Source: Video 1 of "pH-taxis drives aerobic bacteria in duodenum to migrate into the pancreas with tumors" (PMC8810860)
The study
The authors use mathematical models and simple flow devices to ask how pH, dissolved gases and fluid flow affect the movement of aerobic bacteria from the duodenum towards the pancreas. A T-shaped hollow cylinder, 4 mm in diameter and cast in the clear silicone PDMS, stands in for the junction of duodenum and duct.

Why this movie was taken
It is the condition without a pH gradient, to be compared with bacteria supplied in acid. Pseudomonas fluorescens (ATCC 13525) in 80 mmol/l sodium bicarbonate is supplied to one cylinder through the upper inlet; the right cylinder carries bicarbonate solution flowing at 20 μl/min. There is no added dye: the bacteria are seen by their intrinsic fluorescence under 350 nm light in the dark, filmed with a CMOS camera sensor. Brightness is used as a measure of bacterial amount; individual cells are not expected to be resolved. Single view, with no labels, clock or scale bar; the frame interval is not stated.

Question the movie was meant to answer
How is the bacterial fluorescence distributed around the junction and along the right cylinder, and does this change with time?

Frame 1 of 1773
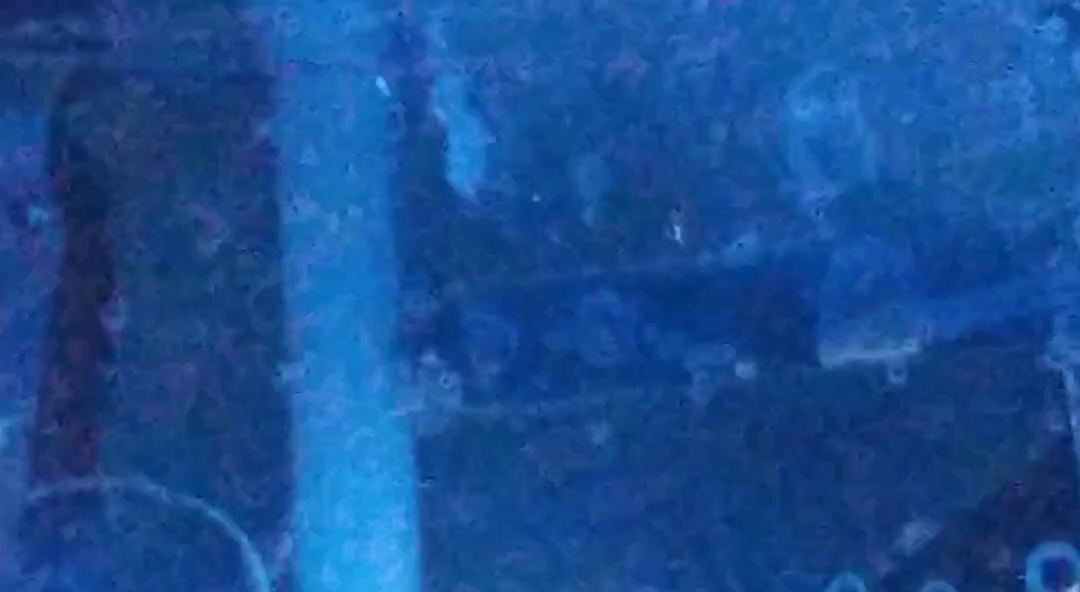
The system is a suspension of Pseudomonas fluorescens, a flagellated aerobe, in a T-shaped model of the duodenum and pancreatic duct. The upright cylinder represents the duodenum and holds the bacteria; the side branch represents the duct and carries bicarbonate, presumably toward the junction. At 20 μl/min through a 4 mm bore, mean flow is only about 27 μm/s and should approach 53 μm/s on the axis, slower near the wall. The related P. putida swims at about 32 μm/s (PMC9765564), but directed drift is usually well below swimming speed, so a guided advance would probably need the slow fluid near the wall. With bicarbonate on both sides the pH cue is removed, so this run tests what swimming, mixing and any gas gradients do alone. The fluorescence probably comes largely from pyoverdine, an iron-scavenging pigment this species secretes, so dissolved pigment could add to the signal from cells.

At the start, the bacteria form a continuous column above and below the junction, but they do not yet fill it evenly. Below the junction the column spans the full bore; beside the branch mouth it is about half a millimetre narrower, and its branch-side margin is also thin above the mouth. Clear fluid probably occupies that margin. The column is brightest at its lower end; more cells or uneven illumination could explain that. The branch stays dark between its faint walls, so no substantial bacterial population is detectable there yet, although sparse cells would be missed.

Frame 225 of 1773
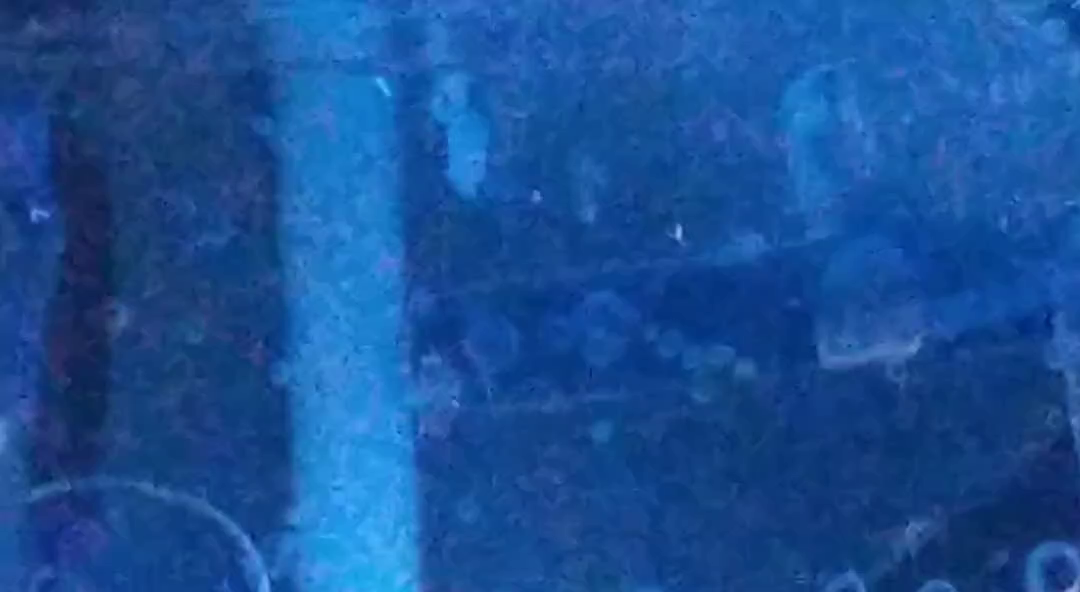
The bacterial suspension has filled in the branch-side margin of the duodenum-like cylinder. Beside the branch mouth its edge has moved outward by about 0.4 mm, mostly within the first hundred or so frames, and along the wall above the mouth by about 0.25 mm. The upper column has also brightened, by about 8 per cent against about 4 per cent in the nearby background, while the full-width column below the junction has hardly changed. The branch itself remains dark along its length.

This is redistribution within the supplied cylinder rather than entry into the duct. The edge grows steeper above the mouth as it moves and stops at about the line of the cylinder wall, as expected if fresh suspension from the upper inlet displaces clear fluid left along that side; swimming or diffusion alone would more likely blur it. The flow that would do this cannot be seen, so the cause remains a guess.

Within the branch, random runs and turns spread motile bacteria like diffusion, at roughly 10⁻⁶ to 10⁻⁵ cm²/s in other species. Against about 27 μm/s, such spreading would carry cells only a few to a few tens of micrometres inward on average, too little to see here. Slow or sparse entry cannot be excluded.

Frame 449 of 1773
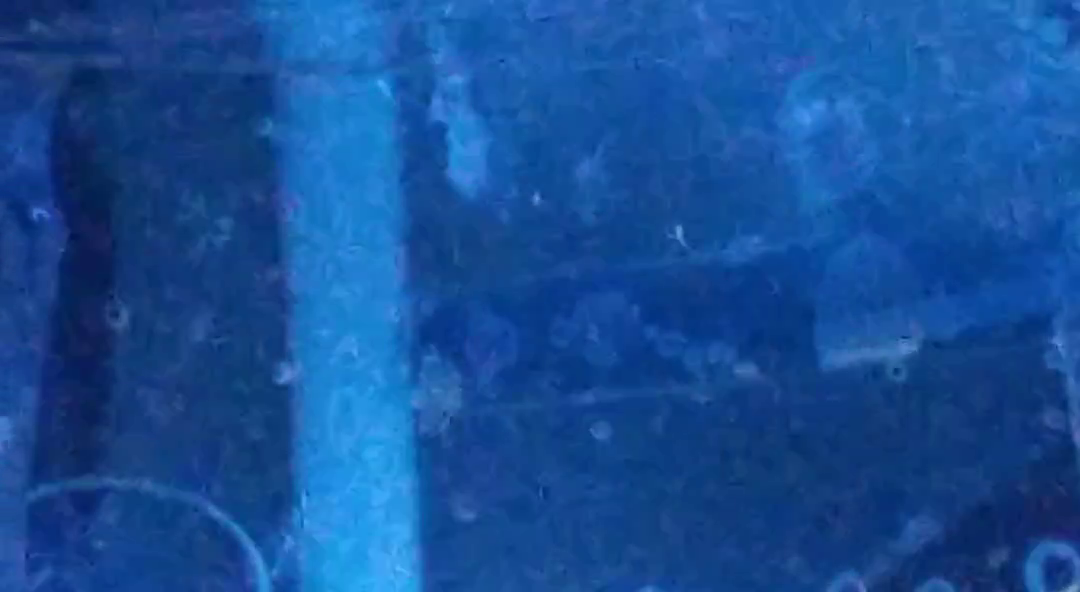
The bacterial suspension finishes filling the duodenum-like cylinder, with no detectable movement into the duct-like branch. Above the junction the branch-side edge creeps outward by only a further 0.07 mm or so and the upper column brightens by about 3 per cent, while the edge at the branch mouth has already stopped. The slowing suggests that the clear margin is nearly used up and that suspension supply and branch outflow are reaching a steady arrangement. The branch stays dark. The pale patch at the lower lip of the mouth was already there and does not grow or extend inward, so it gives no sign of cells settling and advancing along the wall.

The column below the junction is also no dimmer than before, and no dark stream crosses it. Bicarbonate leaving the branch is therefore not visibly diluting the suspension, perhaps because fresh bacteria keep arriving; the flow itself cannot be seen here.

Respiring cells could still create an oxygen difference across the junction. However, PDMS is known to be permeable to oxygen, which probably weakens that gradient. If such a cue exists, it has not yet drawn a detectable population into the branch.

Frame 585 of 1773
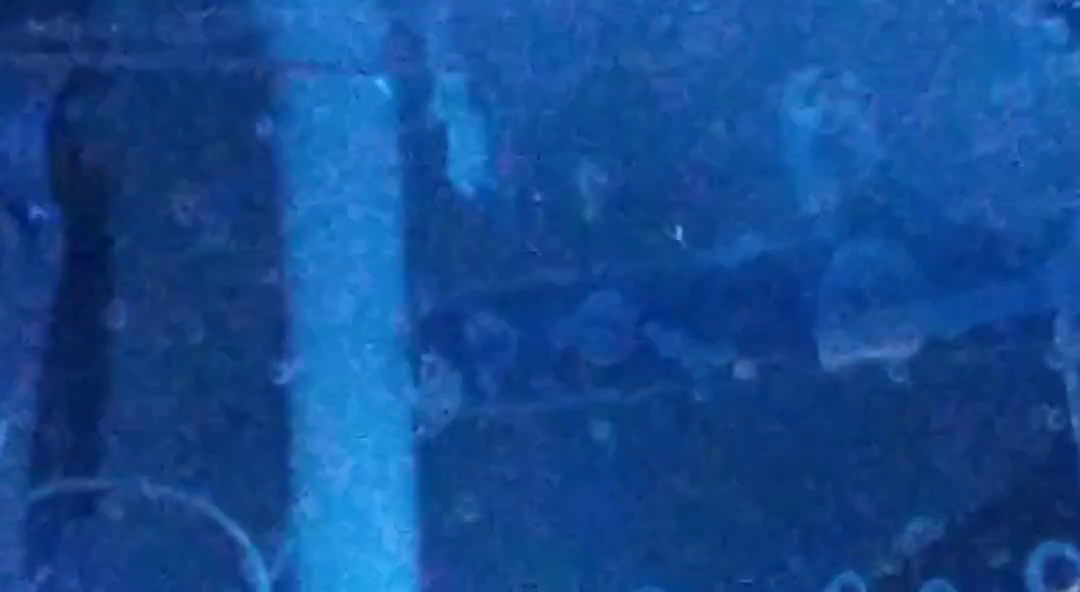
The bacterial population now holds its place: its fluorescence spans the duodenum-like cylinder, its branch-side edge no longer advances, and the signal stops at the branch mouth. The duct-like branch remains dark, with the same faint patches in the same places, so these are not an advancing population. A slight dimming at the very end affects the empty background as well, so it reflects exposure or lighting rather than a loss of bacteria.

The steady column also gives no sign of growth, clearance or progressive settling. Growth would not be expected over a short run, since bicarbonate provides no organic carbon for this heterotroph.

Fluorescence shows where cells or their pigment are, not whether the cells are swimming. The bacteria may be motile but undirected, or may swim poorly in this alkaline, nutrient-poor medium; either would leave the branch dark. The result so far therefore fits the absence of a strong directional cue, but does not by itself prove it.

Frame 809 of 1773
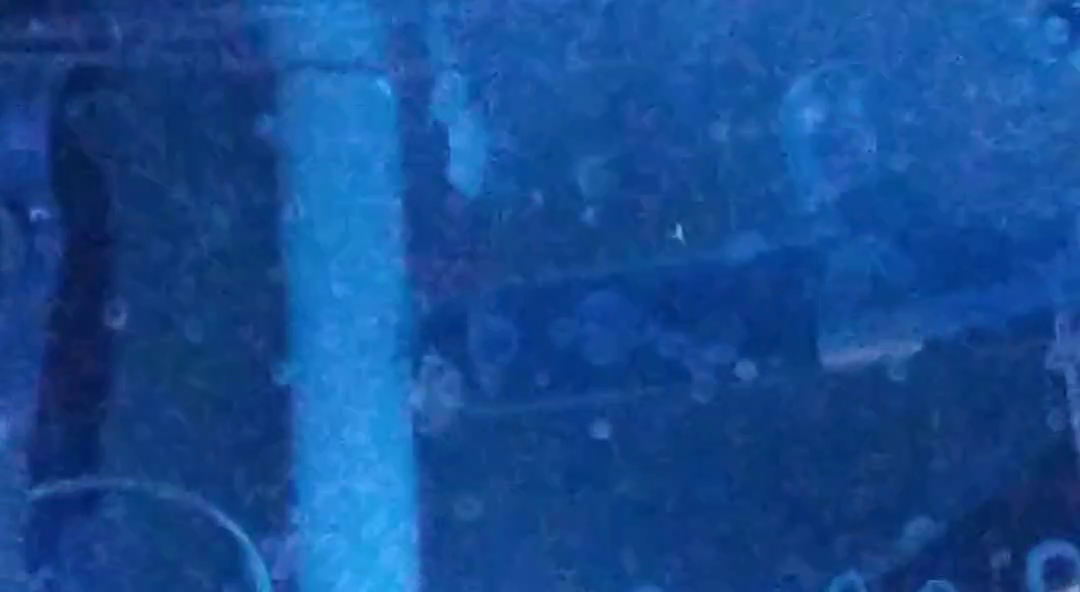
The bacteria still show no net redistribution: the duodenum-like cylinder stays filled, and the duct-like branch is dark from its mouth along its length. Fluctuations inside the column and along its edges come and go between frames, so they do not show cells gathering or leaving.

The population also forms no visible bands or plumes within its own cylinder. In dense, still suspensions of other aerobic swimmers, cells that deplete oxygen often collect where it is replenished, such as an air interface. Here no bright layer builds along the oxygen-permeable PDMS walls or at the branch mouth. Oxygen may therefore be fairly uniform, cells too sparse to deplete it much, or supply flow strong enough to erase such patterns. A thin layer of cells would be missed at this resolution, so weak oxygen-seeking remains possible, but nothing suggests it is moving many bacteria toward the duct.

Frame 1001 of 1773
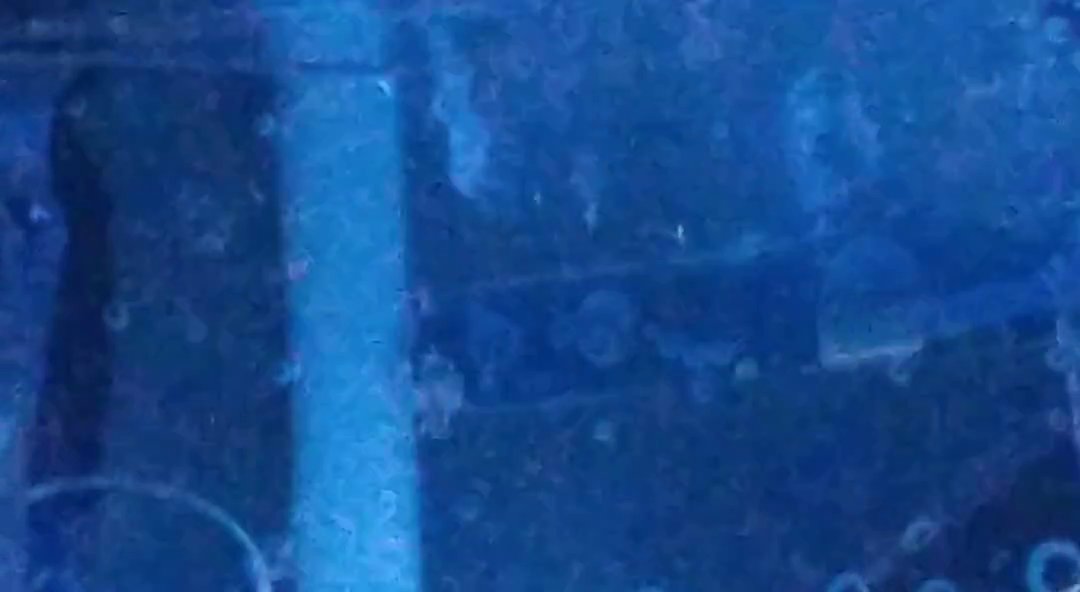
The bacteria again show no net movement: their fluorescence fills the duodenum-like cylinder past the junction and stops at the mouth of the duct-like branch, which stays dark. Small specks along the column's edges flicker in and out without spreading, so they do not show cells leaving or colonising the wall.

This persistence probably reflects a balance rather than an invasion still too slow to see. If bicarbonate flows out at about 27 μm/s, outflow and random swimming with the spreading rates assumed earlier should balance within seconds near the branch axis, leaving a thin boundary that then holds still. Cells creeping along the slow-moving wall layer would take longer, but the branch walls do not brighten inward from the mouth. Without a pH difference, any swimming by these bacteria is therefore producing no detectable upstream population, although sparse cells remain below detection.

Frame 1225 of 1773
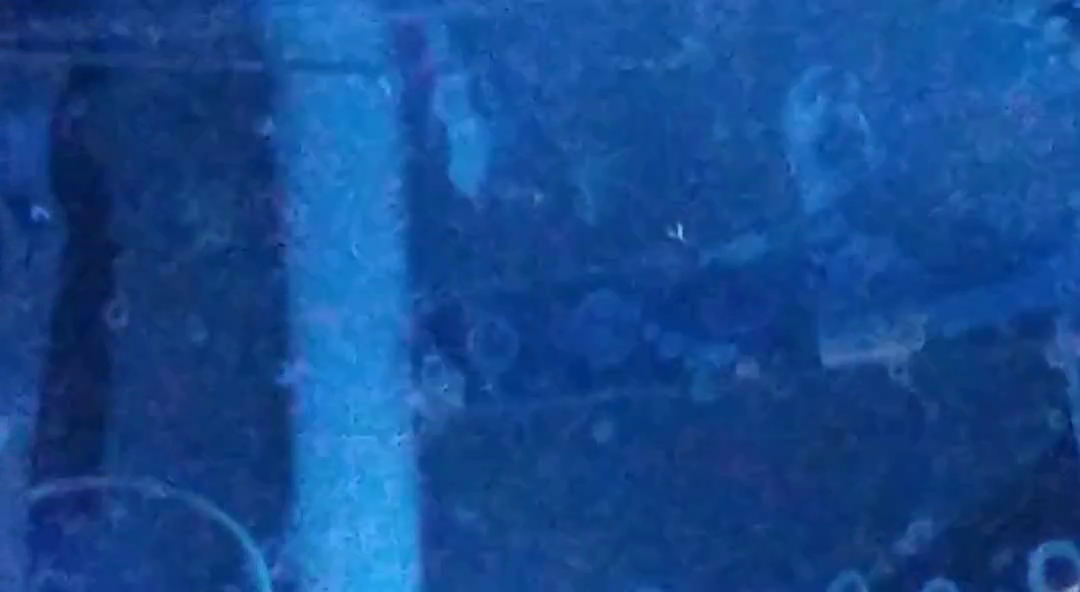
The bacterial population again shows no net redistribution: its fluorescence fills the duodenum-like cylinder and ends at the mouth of the duct-like branch. The pale patches deep in the branch, including those by its far fitting, stay in place and vary only within frame-to-frame flicker. A dark stretch separates them from the bacterial column, so they are probably features of the device rather than cells that swam upstream.

The flow itself probably gives these bacteria little directional guidance. In other flagellated species, shear near a surface can turn cells to face upstream, typically at about one per second or more. Here, fully developed flow would give a wall shear of only about 0.05 per second. Cells close to the wall would thus be carried back very slowly but hardly steered, and their random swimming has produced no visible advance along it. Sparse wall-hugging cells would still escape detection.

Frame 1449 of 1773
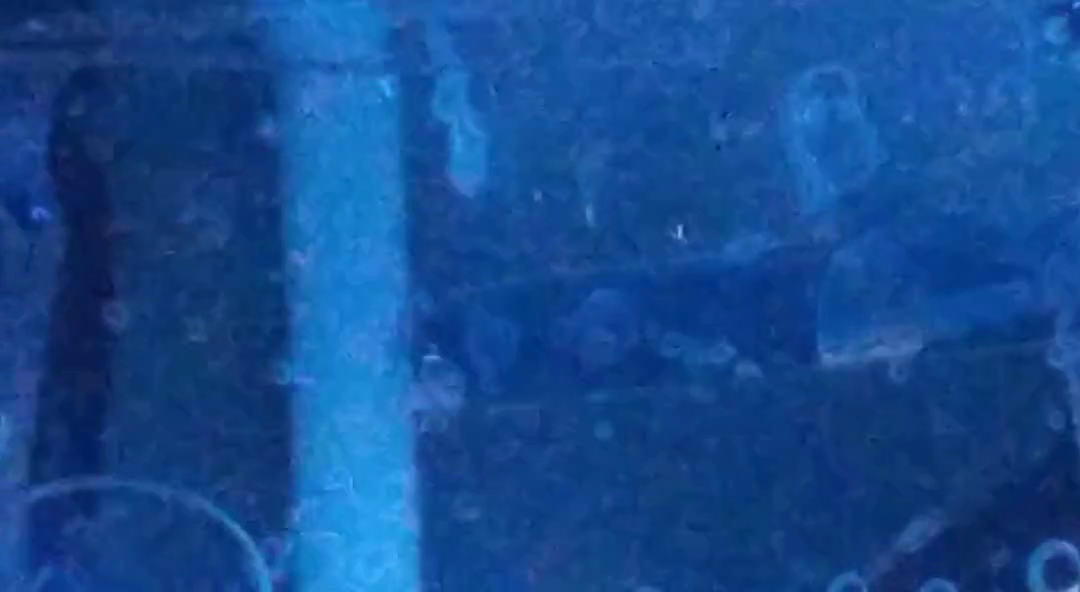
The bacterial population still shows no net redistribution: its fluorescence fills the duodenum-like cylinder past the junction and stops at the mouth of the duct-like branch. The branch stays dark up to the fixed patches near its far fitting, whose outlines sharpen and blur from frame to frame without spreading, so they are not cells arriving.

The uniform bicarbonate also makes the dark branch easier to interpret. If the fluorescence depends on pH, as it may for pyoverdine, a pH difference could change brightness without moving any bacteria. Pyoverdine is also known to lose its fluorescence when it binds ferric iron (PMC10873284). Here both cylinders should have similar pH, so cells or pigment entering the branch should glow about as they do in the main column. The darkness therefore probably reflects few bacteria rather than quenched fluorescence. The column's steady brightness over this interval likewise shows no marked photobleaching, or pigment and cells replenished fast enough to hide it.

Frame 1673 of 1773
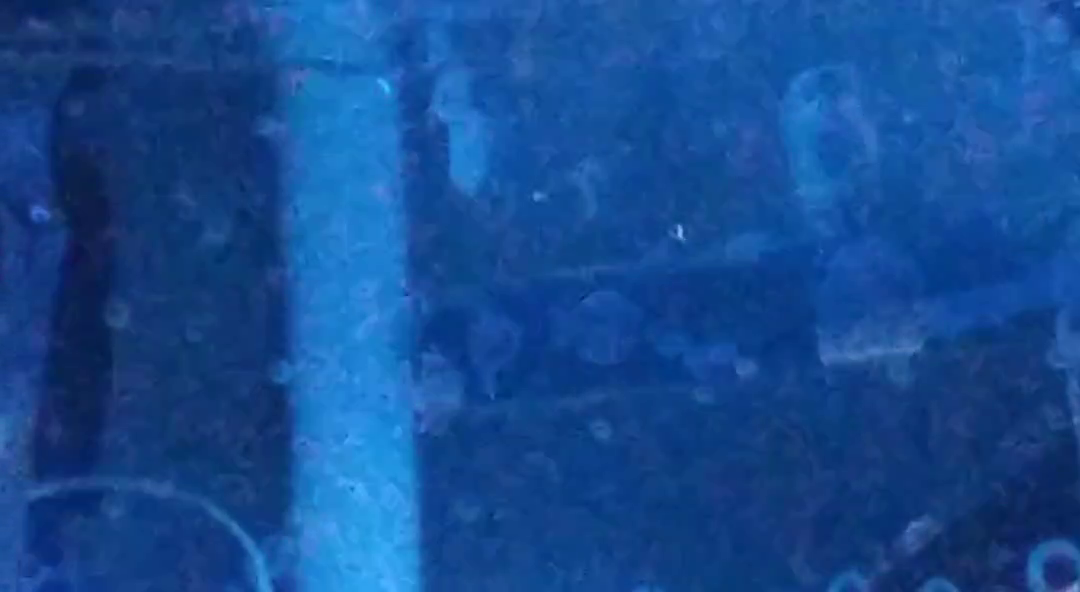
The bacterial population ends this stretch as it began it: it fills the duodenum-like cylinder and stops at the mouth of the duct-like branch, with no advancing front and no lasting brightening along the branch walls. At this sensitivity, swimming, mixing and any oxygen differences together have not carried a detectable population upstream.

This gives a clear baseline for the acid run, though more than pH may differ there. Acid meeting bicarbonate releases CO₂, so a dissolved-gas gradient would form alongside the pH gradient. Unlike solutions can also differ in density, and in a bore this wide even a small difference could drive exchange between the cylinders; here both sides carry the same bicarbonate, so that effect should be weak. Bacterial entry with acid would therefore point to a process linked to the gradient, but comparison with this run alone could not separate pH-guided swimming from CO₂ effects or passive transport.

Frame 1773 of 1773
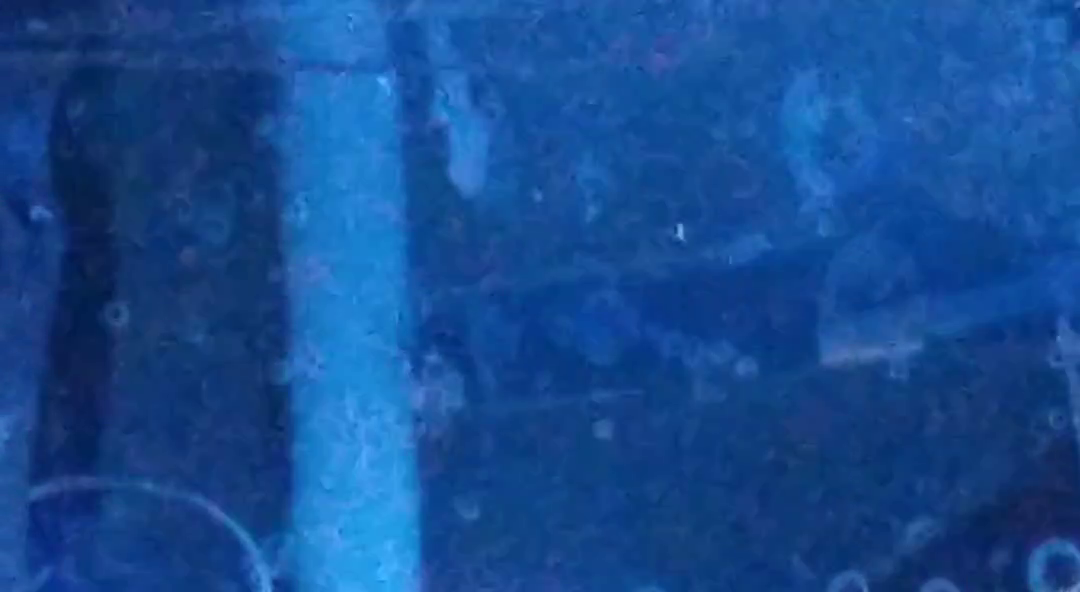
The bacterial population finishes the movie without detectable net movement: it still fills the duodenum-like cylinder past the junction, and the duct-like branch stays dark from its mouth inward. The answer for this condition is therefore early filling of the supplied cylinder's branch-side margin, then a stable distribution, with no measurable bacterial entry into the branch.

How strong that result is depends on the unknown duration. If the movie runs in real time at about 30 frames per second, it covers only about a minute. Over that time, random swimming at the spreading rates assumed earlier would carry cells roughly 0.1 to 0.4 mm even without opposing flow, at most about a tenth of the bore. The sharp edge thus cannot show whether outflow was needed to hold the bacteria back. The early filling covered a similar distance, but it stopped at the mouth instead of continuing into the branch, so it is better explained by fluid settling into place than by spreading cells.

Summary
Pseudomonas fluorescens, a flagellated aerobe, occupies the duodenum-like cylinder, while bicarbonate should flow through the duct-like branch, presumably toward the junction. With bicarbonate on both sides, no pH cue should bias swimming, leaving random motility, flow, mixing and possible oxygen differences to move cells. The calculated mean branch flow, about 27 μm/s, probably exceeds typical chemotactic drift except near the walls.

The one clear bacterial redistribution comes early. At frame 1 the column is about half a millimetre narrower beside the branch mouth than below it, and thin along the branch-side wall above. By frame 225 its edge has moved outward by about 0.4 mm at the mouth and 0.25 mm above it, and filling is nearly complete by frame 449. Fixed device marks and the edge below the junction hardly move, so this is not blur or camera drift. Fresh suspension displacing clear fluid is the likely cause. The distribution then holds to frame 1773, with no front, stream or wall layer advancing into the branch. Small later dimming steps (near frames 590 and 955) also affect the background, so they are not bacterial.

Elapsed time is unknown. If playback is real time at about 30 frames per second, the run lasts about a minute, too short to distinguish a flow-held boundary from slow spreading.

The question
Bacterial fluorescence is concentrated in the upright cylinder, above, beside and below the junction. It changes with time only within that cylinder, as the branch-side margin fills over roughly the first quarter of the movie. The right cylinder shows no bacterial brightening beyond background change. Its fixed pale patches, including the one at the lower lip of the mouth, are visible from frame 1 and most recur in the same places in the acid run, so they are probably device features.

The movie answers the question clearly for bulk fluorescence over its own duration: there is no detectable entry. The same view does reveal entry when it occurs, since in the companion acid movie a bright front is already inside the branch at the start and advances by about 4 mm over a similar number of frames. For bacteria the answer is partial, because sparse or wall-hugging cells would be missed, and neither swimming nor flow is visible. The contrast fits an effect of the acid condition, but the pair cannot separate pH-guided swimming from CO₂, density or other passive transport, and neither duration is stated.

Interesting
1. The upper column brightens by about 11 per cent from frame 1 to frame 449, against about 2 per cent at the lower end, as the branch-side margin fills. The background beside the upper column also rises by about 5 per cent, so exposure explains part of this. The rest suggests that the supplied suspension was still displacing clear fluid when filming began. Confidence in the filling is high, in its cause moderate. The remaining lower-end brightness may be uneven lighting. Film the junction from before loading, with passive fluorescent beads and a uniform pyoverdine flat field.

2. If both movies play in real time at about 30 frames per second, the acid front advances at roughly 65 μm/s against opposing flow, faster than the 32 μm/s swimming of the related P. putida (PMC9765564). Either the movies are time-lapse or bulk fluid exchange carries cells or pigment. Confidence is low without the frame interval. Repeat the acid run with a known clock, killed or non-motile cells, and density-matched solutions.

3. The signal shows no dissolved-pigment halo spreading into the branch. Fluorescence may be mostly cell-associated, or outflow and the short run may hide diffusing pyoverdine. Confidence in the absence of a visible halo is moderate; confidence in its cause is low. Compare filtered supernatant, washed cells and a non-motile or pyoverdine-deficient strain carrying GFP, with and without branch flow.

